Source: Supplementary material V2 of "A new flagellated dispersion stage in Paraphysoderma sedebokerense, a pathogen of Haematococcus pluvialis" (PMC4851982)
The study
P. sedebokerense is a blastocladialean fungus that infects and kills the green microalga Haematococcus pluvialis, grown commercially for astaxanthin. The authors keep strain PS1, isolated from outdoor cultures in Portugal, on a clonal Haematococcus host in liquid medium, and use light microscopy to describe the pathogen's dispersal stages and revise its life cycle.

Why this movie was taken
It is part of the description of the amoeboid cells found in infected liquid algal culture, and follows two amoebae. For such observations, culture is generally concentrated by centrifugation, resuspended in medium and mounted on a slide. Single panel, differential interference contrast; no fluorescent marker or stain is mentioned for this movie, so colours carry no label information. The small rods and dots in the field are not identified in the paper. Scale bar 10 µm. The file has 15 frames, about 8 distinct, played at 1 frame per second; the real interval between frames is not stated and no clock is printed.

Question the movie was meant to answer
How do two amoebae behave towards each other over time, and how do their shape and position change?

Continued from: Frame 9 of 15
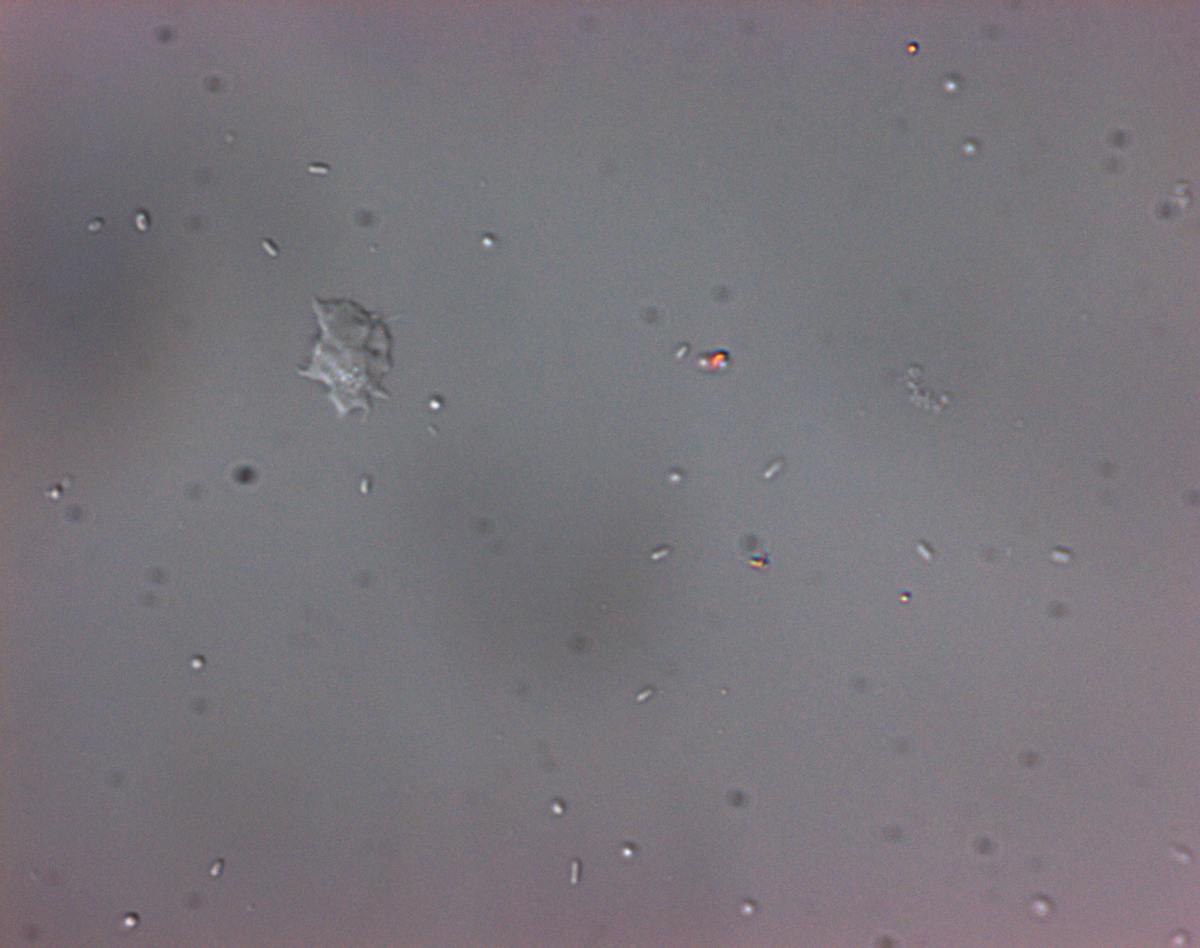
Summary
Wall-less amoebae of *P. sedebokerense* change shape and crawl, probably through actin-driven protrusion, adhesion to the glass and cortical contraction; crawling zoospores of the chytrid *Spizellomyces*, a different fungal lineage, do concentrate actin in their leading pseudopods (PMC7213984). Times are playback positions at 1 frame per second; the real interval is unknown, so no speed can be given.

At frame 1 (0 s), two bodies are joined by a narrow neck, one spread and one thick. By frames 2–3 (1–2 s) they have exchanged these shapes and a spiny lobe has grown beside the junction, leaving a cleft between the lobes. The cleft largely closes at frame 4 (3 s), and by frame 5 (4 s) one compact body advances behind a thin spiny front and trails a thread. It flattens somewhat and turns at frame 6 (5 s), loses the thread at frame 7 (6 s), and by frame 9 (8 s) is slightly longer and less spiny, with no gain in area. It keeps moving afterwards: the front forks into two arms by frame 12 (11 s), the rear draws in, and the front between the arms is a deep notch at frames 13–14 (12–13 s). By frame 15 (14 s) the body has pulled together, covering about a third less area than at frame 11 with much stronger relief, so it has probably thickened and partly lifted off the glass. The centre of the mass has shifted roughly 5 µm by frame 9 and 9 µm by frame 15, while the surrounding bacteria stayed in place, so the displacement is active.

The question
The movie answers this partly. Shape and position are clear: two connected, changing bodies (frames 1–3) draw together (frame 4), then move as one outline (frames 5–11), become two-armed again (frames 12–14) and contract (frame 15), with no separation seen. This looks like fusion, and that is the likeliest reading. A review of later work reports that a larger, about 5 µm, amoeba type of this species has been suggested to arise by fusion of two amoebae (PMC6446968). It is not proven here, because no membranes or nuclei are resolved and the first frame already shows contact, so the approach is not recorded. Shape alone cannot decide: in the same paper's zoospore movie, an apparently single amoeba about 3 µm across passes through a two-lobed, necked shape and becomes compact again. The body here is much larger, about 9 by 6.5 µm when spread, which favours two cells' worth of material but could also be one large, flat amoeba. Tight overlap remains possible, especially given the curved line in frame 9 and the return of two arms, as does an incomplete division reversing.

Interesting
1. The joined body first advances with one main front (frames 5–6), although two spiny lobes existed before, and later forks into two arms (frames 12–14) before contracting. In *Dictyostelium*, neutrophils and a chytrid, one extending pseudopod strongly inhibits a second (PMC7725310). The fork could be a lapse of such inhibition in one large cell, or two cells polarising separately again. Confidence is high for the shapes, low for the cause. Live actin and membrane labels in differently marked amoebae would test it, and nuclear staining would show whether nuclei remain separate.

2. The margin switches from many fine spikes (frames 5–6) to fewer broad points (frame 9), and long thin spikes return beside the front by frame 11. The change is therefore reversible: it could be alternating filopodium-like and sheet-like protrusion, or retraction fibres being filled in and left again. Confidence is high for the change, low for the mechanism. Timed imaging of labelled actin, with Arp2/3 and formin inhibitors, would separate these.

3. A small dark spot near the rear appears at frame 5 and travels with the body through frame 9. It is probably not the spot of frame 4, which lay where the cleft had been and vanished. Moving with the cell favours a vacuole or a thin region, but no filling and emptying cycle is shown. Confidence is moderate that it belongs to the cell, low for its identity. Fast z-stacks at different osmolarities would show whether it is a contractile vacuole.

